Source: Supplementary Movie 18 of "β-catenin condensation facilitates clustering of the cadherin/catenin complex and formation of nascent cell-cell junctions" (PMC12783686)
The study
The authors ask whether the disordered N- and C-terminal regions (IDRs) of β-catenin, through which it can form condensates, matter for the organization of the cadherin/catenin complex and for cell-cell junctions. They use purified proteins and cultured cells expressing wild-type or mutated β-catenin.

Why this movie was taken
It is part of an assay in which MDCK (dog kidney epithelial) cells are seeded sparsely on collagen-coated glass and filmed live by spinning disk confocal as single cells migrate and meet. These cells lack endogenous β-catenin and express mScarlet-tagged β-catenin cIDR*, in which aromatic amino acids of the C-terminal IDR are mutated. The single channel shows mScarlet-β-catenin in the Fire look-up table: dark blue/purple is low signal, red to yellow/white is high. One panel; 47 frames, about 3 min apart; printed clock (h:min:s) from 00:00:00 to 02:18:00. Scale bar 10 µm.

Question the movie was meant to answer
How do neighbouring cells with this mutant β-catenin behave towards each other over time, and where is the β-catenin signal?

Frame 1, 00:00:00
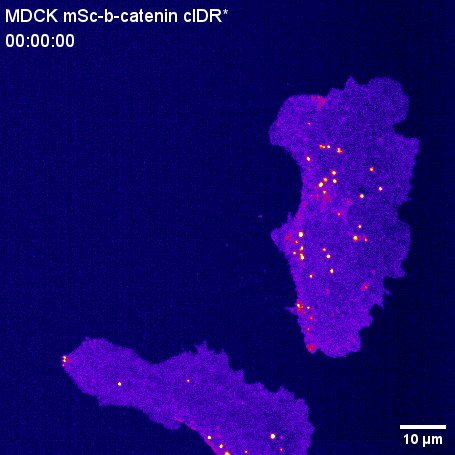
Two MDCK cells are still separate, so their cadherin has no partner on the neighbouring cell to bind. Normally, when epithelial cells touch, E-cadherins from opposing membranes bind in trans. β-catenin holds the cadherin tail and recruits α-catenin, which links the complex to actin. Clusters then grow along the contact as protrusion there quiets and the cells stay joined. Here the only β-catenin should be the tagged cIDR* mutant, so the test is whether cells with an altered C-terminal disordered region can still gather the complex at a contact and hold it.

For now, mScarlet-β-catenin is spread at a low level through both thin, flattened cells, probably as a mix of cytosolic and cadherin-bound protein, and it does not outline the free edges. Bright puncta stand out against this, many of them along the smoother, concave side of the upper cell. They could be endocytic vesicles carrying cadherin, condensates or small membrane clusters; a still frame cannot separate these. Both cells have scalloped, spiky margins typical of lamellipodia and retraction fibres. The lower end of the upper cell faces the ragged edge of its neighbour across roughly 10 µm of bare collagen, close enough for modest spreading to bring them together. No line of β-catenin crosses the upper cell, so it is probably a single cell.

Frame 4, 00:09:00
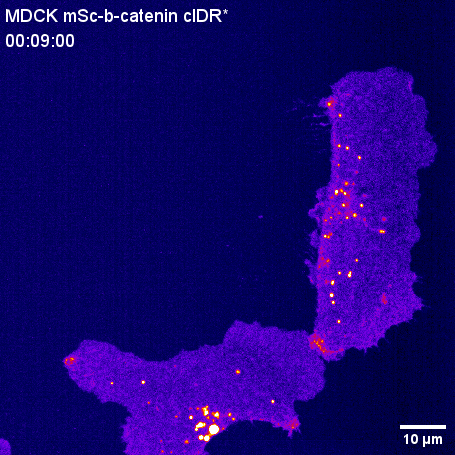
The two cells have now made first contact, mainly because the lower cell drove a broad lamellipodium into the tail corner of its neighbour. That lobe formed by 6 min and crossed the remaining gap within the next 3, fast enough for actin-driven protrusion. The upper cell is moving away from its concave side, which is therefore its rear: the rear's upper lobe snapped in by several micrometres and left retraction fibres on the collagen.

β-catenin is concentrated where they touch, over roughly 5 µm, but this is not yet proof of a junction. The same corner of the upper cell already carried puncta before contact, and free corners of both cells are similarly enriched. Trailing membrane, folded or gathering cadherin as it retracts, could explain this without trans binding. Growth of the signal along the contact would argue for adhesion.

The large, bright bodies in the lower cell came into view as it moved; they could be endosomes, lysosomes or condensates.

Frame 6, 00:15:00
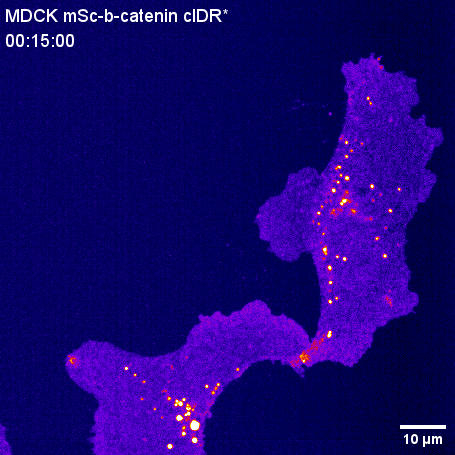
The two cells are now pulling on their contact, and it holds. After 9 min the lower cell withdrew the underside of its lobe, leaving a spiky edge, and its body shifted away from the partner. By 15 min its arm and the upper cell's tail meet at a tapered neck only about 5 µm wide. β-catenin follows this neck as a patchy streak nearly 10 µm long. Its persistence under apparent tension favours cadherin adhesion, with the mutant presumably still helping couple it to actin. However, the streak runs largely along the bridge, so stretched or overlapping membrane, or material swept in from the lower cell's retracted corner, could contribute.

The upper cell's concave side is no longer simply a rear: within 6 min it extended a lamellipodium over 10 µm long. Puncta remain along its base, as expected if vesicles or condensates stay in the thicker cell body. Neither cell's protrusion is broadly suppressed by this small contact.

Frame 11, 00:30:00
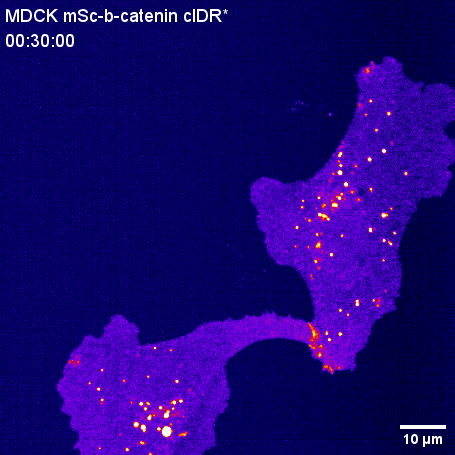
The two cells are turning a brief overlap into a compact adhesion. At 18 min the lower cell's lobe met the upper cell's tail over about 12 µm, and mScarlet-β-catenin formed a smooth crescent up to 4 µm wide. That even signal is what two overlapping lamellae could give by summing. By 24 min it had condensed into bright clusters in a narrower band of about 8 µm, set across the bridge, and it stayed there. Overlap alone explains this poorly; trans-bound cadherin clustering with the mutant β-catenin, probably aided by actin contraction, fits better. It also eases my earlier concern about a streak running along the bridge.

The contact holds as the lower cell's body moves away, thinning its arm to about 5 µm, and spreads from its far and lower sides. Protrusion has quieted at the contact but not elsewhere: the upper cell also advances on its outer side. The signal beyond the arm lies on the upper cell's retracting tail edge, so it need not mean the junction is lengthening.

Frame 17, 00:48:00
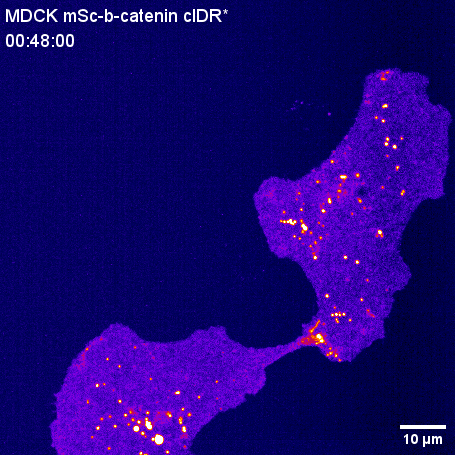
The contact is under growing strain and reorganising, but it has not broken. The lower cell's arm straightened and thinned from about 5 to 2 µm at the neck, probably under actomyosin tension, while its body advanced a broad lamella along the arm's base and shortened the free span by about a third. So the cells are drawing nearer here without widening their contact.

Mutant β-catenin did not remain in the narrow band: it broadened between 33 and 39 min into a meshwork 4–6 µm wide, narrowed by 42 min, and by 48 min was brightest in a wedge about 5 µm across at the arm tip. Renewed membrane overlap followed by retraction could explain the cycle. The final wedge and its short streaks fit cadherin clusters gathered by pull, though narrowing membrane alone would also concentrate signal.

The upper cell keeps spreading on the outer side of its tail, so this small adhesion still restrains motility only locally.

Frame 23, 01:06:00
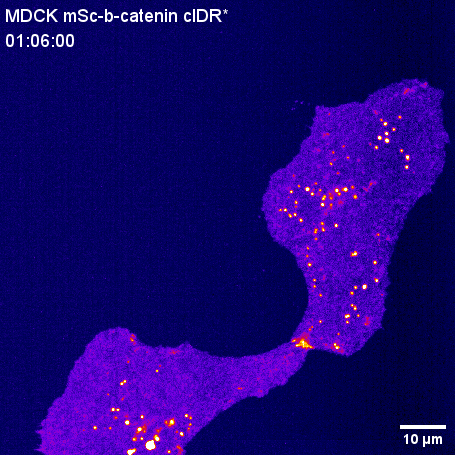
The lower cell has filled in its arm, but the contact has stayed small. Its lamella advanced along the tether and reached the neighbour's tail between 54 and 57 min, turning the roughly 2 µm neck into a broad extension. This probably relieved strain on the tether. Instead of spreading along the tail, however, that front stalled, leaving a notch beside the junction. By 66 min, mutant β-catenin had gathered into a bright cluster about 4 µm long at the meeting point, without the earlier streaks. Its persistence after the arm widened makes membrane narrowing a weaker explanation and favours clustered cadherin, although local folding or overlap remains possible. In wild-type MDCK cells, contacts often lengthen over about an hour; cIDR* may impair that growth, but the cells' geometry could also limit it.

The upper cell drove a thin lamellipodium nearly 10 µm into its concavity between 57 and 60 min, and faint puncta later entered it. Its outer tail lobe withdrew, so spreading there was not sustained.

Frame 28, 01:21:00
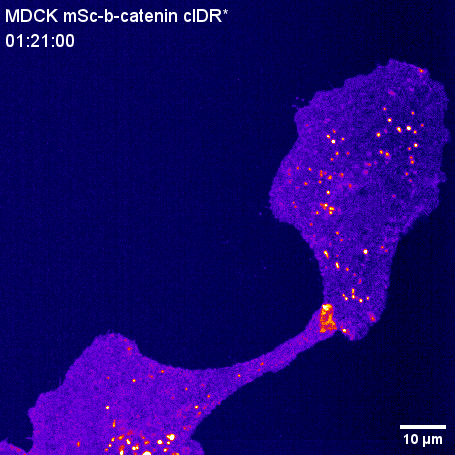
The two cells are pulling apart again, and the adhesion holds while being remodelled. The lower cell's arm, refilled earlier, has thinned from about 9 to 4–5 µm midway, so any relief of strain was brief. The contact has moved some 7 µm with the upper cell's retracting tail, suggesting that it carries load.

Mutant β-catenin first spread from its small cluster into a mesh by 69 min, then formed an oval about 5 by 7 µm at 75 min, brighter at its rim than inside. By 81 min it had condensed into a bright patch about 3 by 6 µm, set across the arm tip. This repeats the earlier cycle: probably membrane overlap, then cadherin clusters compacted by actomyosin pull. The contact has grown modestly but remains a patch, not a long, thin junction.

The upper cell is now fan-shaped, spreading at its end opposite the contact while its tail tapers. That fits contact-biased polarity, although it was already migrating before contact. On the lower cell's far side, the margin of what is probably a third cell came into view by 78 min and appears to touch it by 81 min, with little β-catenin gathered there yet.

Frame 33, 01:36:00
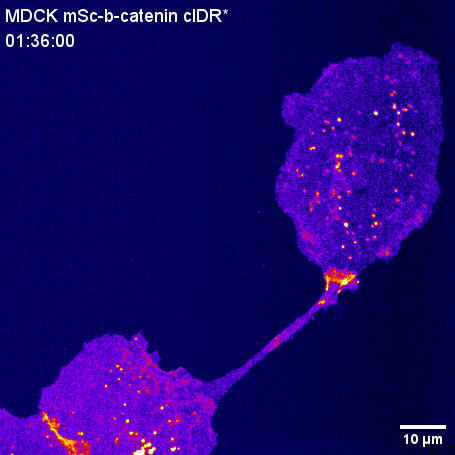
The first adhesion is now strongly stretched but holds, while the lower cell builds a second one with another neighbour. The upper cell reeled in its tail, carrying the contact about 9 µm with it, and the lower cell's arm thinned from 4–5 to about 2 µm, most likely under actomyosin tension from both cells. Mutant β-catenin stayed at the arm tip, passing through an open, bright-edged patch to become a cap about 7 µm wide, with short streaks running into the arm along the line of pull. This fits cadherin clusters under load, although free retracting edges also brighten slightly.

On its far side, the lower cell meets what is probably a third cell. Signal there was already a bright patch about 5 µm long at 84 min, and by 96 min it formed a line at least 12 µm long with a patch about 5 µm wide at one end. So cIDR* can support an elongating contact within minutes, which makes impaired lengthening a weaker explanation for the small first contact; geometry and pulling fit better. The broad patch suggests that the cells partly overlap, so this is not yet a uniformly thin junction.

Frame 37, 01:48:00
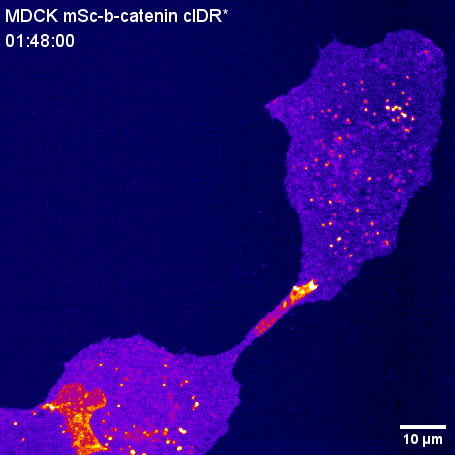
The adhesion is now drawing the two cells together: the lower cell's arm shortened from about 37 to 24 µm, measured from the contact to the cell body, and the contact moved some 8 µm back toward that body. The lower cell advanced at the arm's base while the upper cell's tail lengthened toward the contact, so arm contraction probably combined with protrusion by both cells. Mutant β-catenin compacted from an open cap into a wedge about 6 by 3 µm. Behind it, a stretch of arm 6–8 µm long that was only faintly brighter at 96 min now carries about twice the signal of the rest of the arm and by 108 min is parting from the wedge. Gathered membrane with its cadherin could do this, so that stretch need not be new junction.

At the third cell, the contact broadened from 99 min into a sheet up to 10 µm wide reaching into the lower cell's area, with a brighter mesh below. The sheet's typical signal, above background, is only about 1.3 times the sum of the two cells' own, so overlapping lamellae explain most of it, with cadherin clustering inside the overlap adding the mesh. Whether cIDR* impairs maturation into a thin junction remains open.

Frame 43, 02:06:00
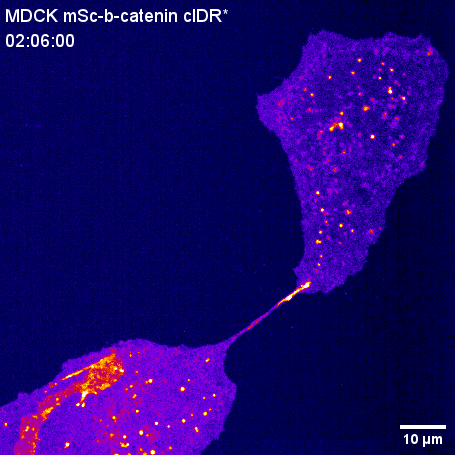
The two cells have stopped drawing together, and their adhesion now hangs on a very thin tether. The lower cell's arm narrowed from 2–3 to about 1 µm by 117 min while staying roughly 25 µm long, so opposing pulls nearly balanced as it emptied toward the lower cell. The β-catenin-rich stretch behind the contact slid down the arm and reached that cell's body by 114 min. A bright punctum that had sat beside the contact followed, covering about 22 µm between 108 and 123 min, near 1.5 µm/min. Retrograde membrane or actin flow, or transport of an internalised piece of junction, could carry it. The contact's wedge became a streak about 8 µm long, aligned with the pull. This fits surviving cadherin clusters under load, though narrowing also packs membrane.

At the third cell, the notch between the cells filled as the pair's outer margin smoothed, and mutant β-catenin now follows a band nearly 30 µm long in view. It remains patchy and several micrometres wide, suggesting continuing overlap, with a sharp streak of about 12 µm near the outer margin, perhaps along contractile actin. So cIDR* supports a lengthening contact, but not yet a uniformly thin one.

The upper cell's puncta regrouped repeatedly, favouring mobile vesicles or condensates over fixed membrane clusters.

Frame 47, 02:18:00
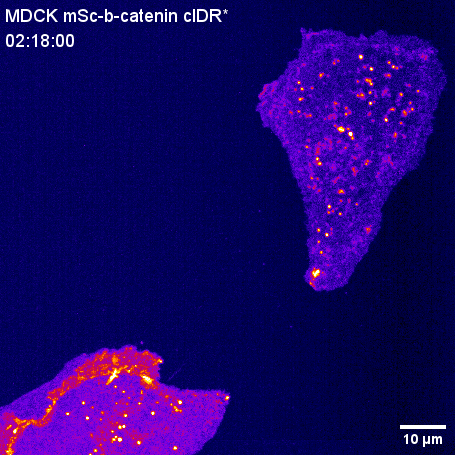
The two cells have separated: their tether gave way between 129 and 132 min, after about two hours of contact. The lower cell's corner recoiled about 7 µm within that interval and some 10 µm by 138 min, leaving retraction fibres and confirming that the tether carried tension. At 132 min each cell held a bright β-catenin cluster: a compact one just inside the upper cell's tail, and another about two-thirds as strong at the lower cell's recoiled corner. The streak was therefore divided between them, as expected if cadherin bonds released or the bridge tore within it. The lower cell's cluster dispersed within the next 3 min, leaving small puncta along the margin and a small spot at its corner at the end. The upper cell's lasted, as a cluster of gathered or internalised cadherin would.

The second contact survived. Near the outer margin its signal broadened again, probably by renewed overlap after recoil; farther along it narrowed to a line about 2 µm wide for some 10 µm before widening again near the edge of view. The mutant can therefore support a thin junction locally, so the first contact's failure may reflect its small size and opposing migration as much as cIDR*. Blaming the mutation requires comparison with wild-type cells.

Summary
Cadherins bridge touching cells, and β-catenin links their tails through α-catenin to actin. A contact survives if adhesion withstands the pull of two crawling cells. Here mScarlet-β-catenin cIDR* was diffuse and punctate in separate cells at 0 min. Contact formed by 9 min, when the lower cell's lamellipodium reached its neighbour's tail, and by 24–30 min the mutant had gathered into bright clusters across the bridge. For the next 100 minutes the contact remained small, repeatedly spreading and compacting while the lower cell's arm thinned, refilled and thinned again. Both cells kept protruding elsewhere. The cells drew together around 96–108 min as the arm shortened. It then thinned to about 1 µm by 117 min as β-catenin-rich material moved down it into the lower cell, and gave way between 129 and 132 min. Its recoil showed that it had carried tension. Meanwhile, from 81–84 min, the lower cell built a second contact with a probable third cell. That contact lengthened, overlapped broadly, narrowed in places and outlasted the first.

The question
The movie answers the descriptive question well for these few cells. Neighbours with cIDR* touch, stay attached under tension for about two hours, then separate (9, 30, 108 and 132–138 min), while another pair stays joined to the end. Mutant β-catenin is diffuse and punctate in the cells and concentrates at contacts, as patches, wedges and streaks at the first, and as a broad, patchy band with locally thin stretches at the second. The movie only partly addresses what the mutation does. cIDR* does not abolish recruitment or adhesion. In two wild-type movies from the same assay, contacts lengthened to 20 µm or more as bright lines within about 20 min of touching and stayed joined, though wild-type cells also overlap broadly later. Two other cIDR* movies show long, broad contacts that do not break. Rupture and small size are thus not inevitable with cIDR*, and could reflect opposing migration or sparse seeding as well as the mutation. Many more pairs are needed.

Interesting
First, the first contact's signal spread and compacted repeatedly: it was broadest near 21, 36–39 and 75 min, with the clearest contractions near 24, 54–63 and 84 min, so the rhythm is irregular. Membrane overlap followed by actomyosin compaction could explain this (moderately sure of the pattern, less of the cause). Image membrane, F-actin and myosin together, and inhibit ROCK.

Second, β-catenin left the junction in two ways. Before rupture, a bright punctum from beside the contact moved about 22 µm into the lower cell at roughly 1.5 µm/min. At rupture both cells held a cluster, the upper somewhat stronger, but the lower cell's dispersed within 3 min while the upper cell's lasted. The punctum could be internalised junction or material in retrograde flow, and the bridge may have parted through bond release or tearing (movement and division are clear, mechanism unsure). Tag β-catenin differently in each cell and label surface cadherin and endosomes.

Third, many mobile puncta persist although cIDR* alters aromatic residues expected to aid condensation. Wild-type cells in the same assay carry puncta at broadly similar density, so the puncta do not obviously depend on those residues. They could be cadherin-bearing endosomes, lysosomes, or condensates formed through remaining regions (their presence is certain, identity unknown). Co-label E-cadherin, EEA1 and LAMP1, and test recovery after bleaching at matched expression.

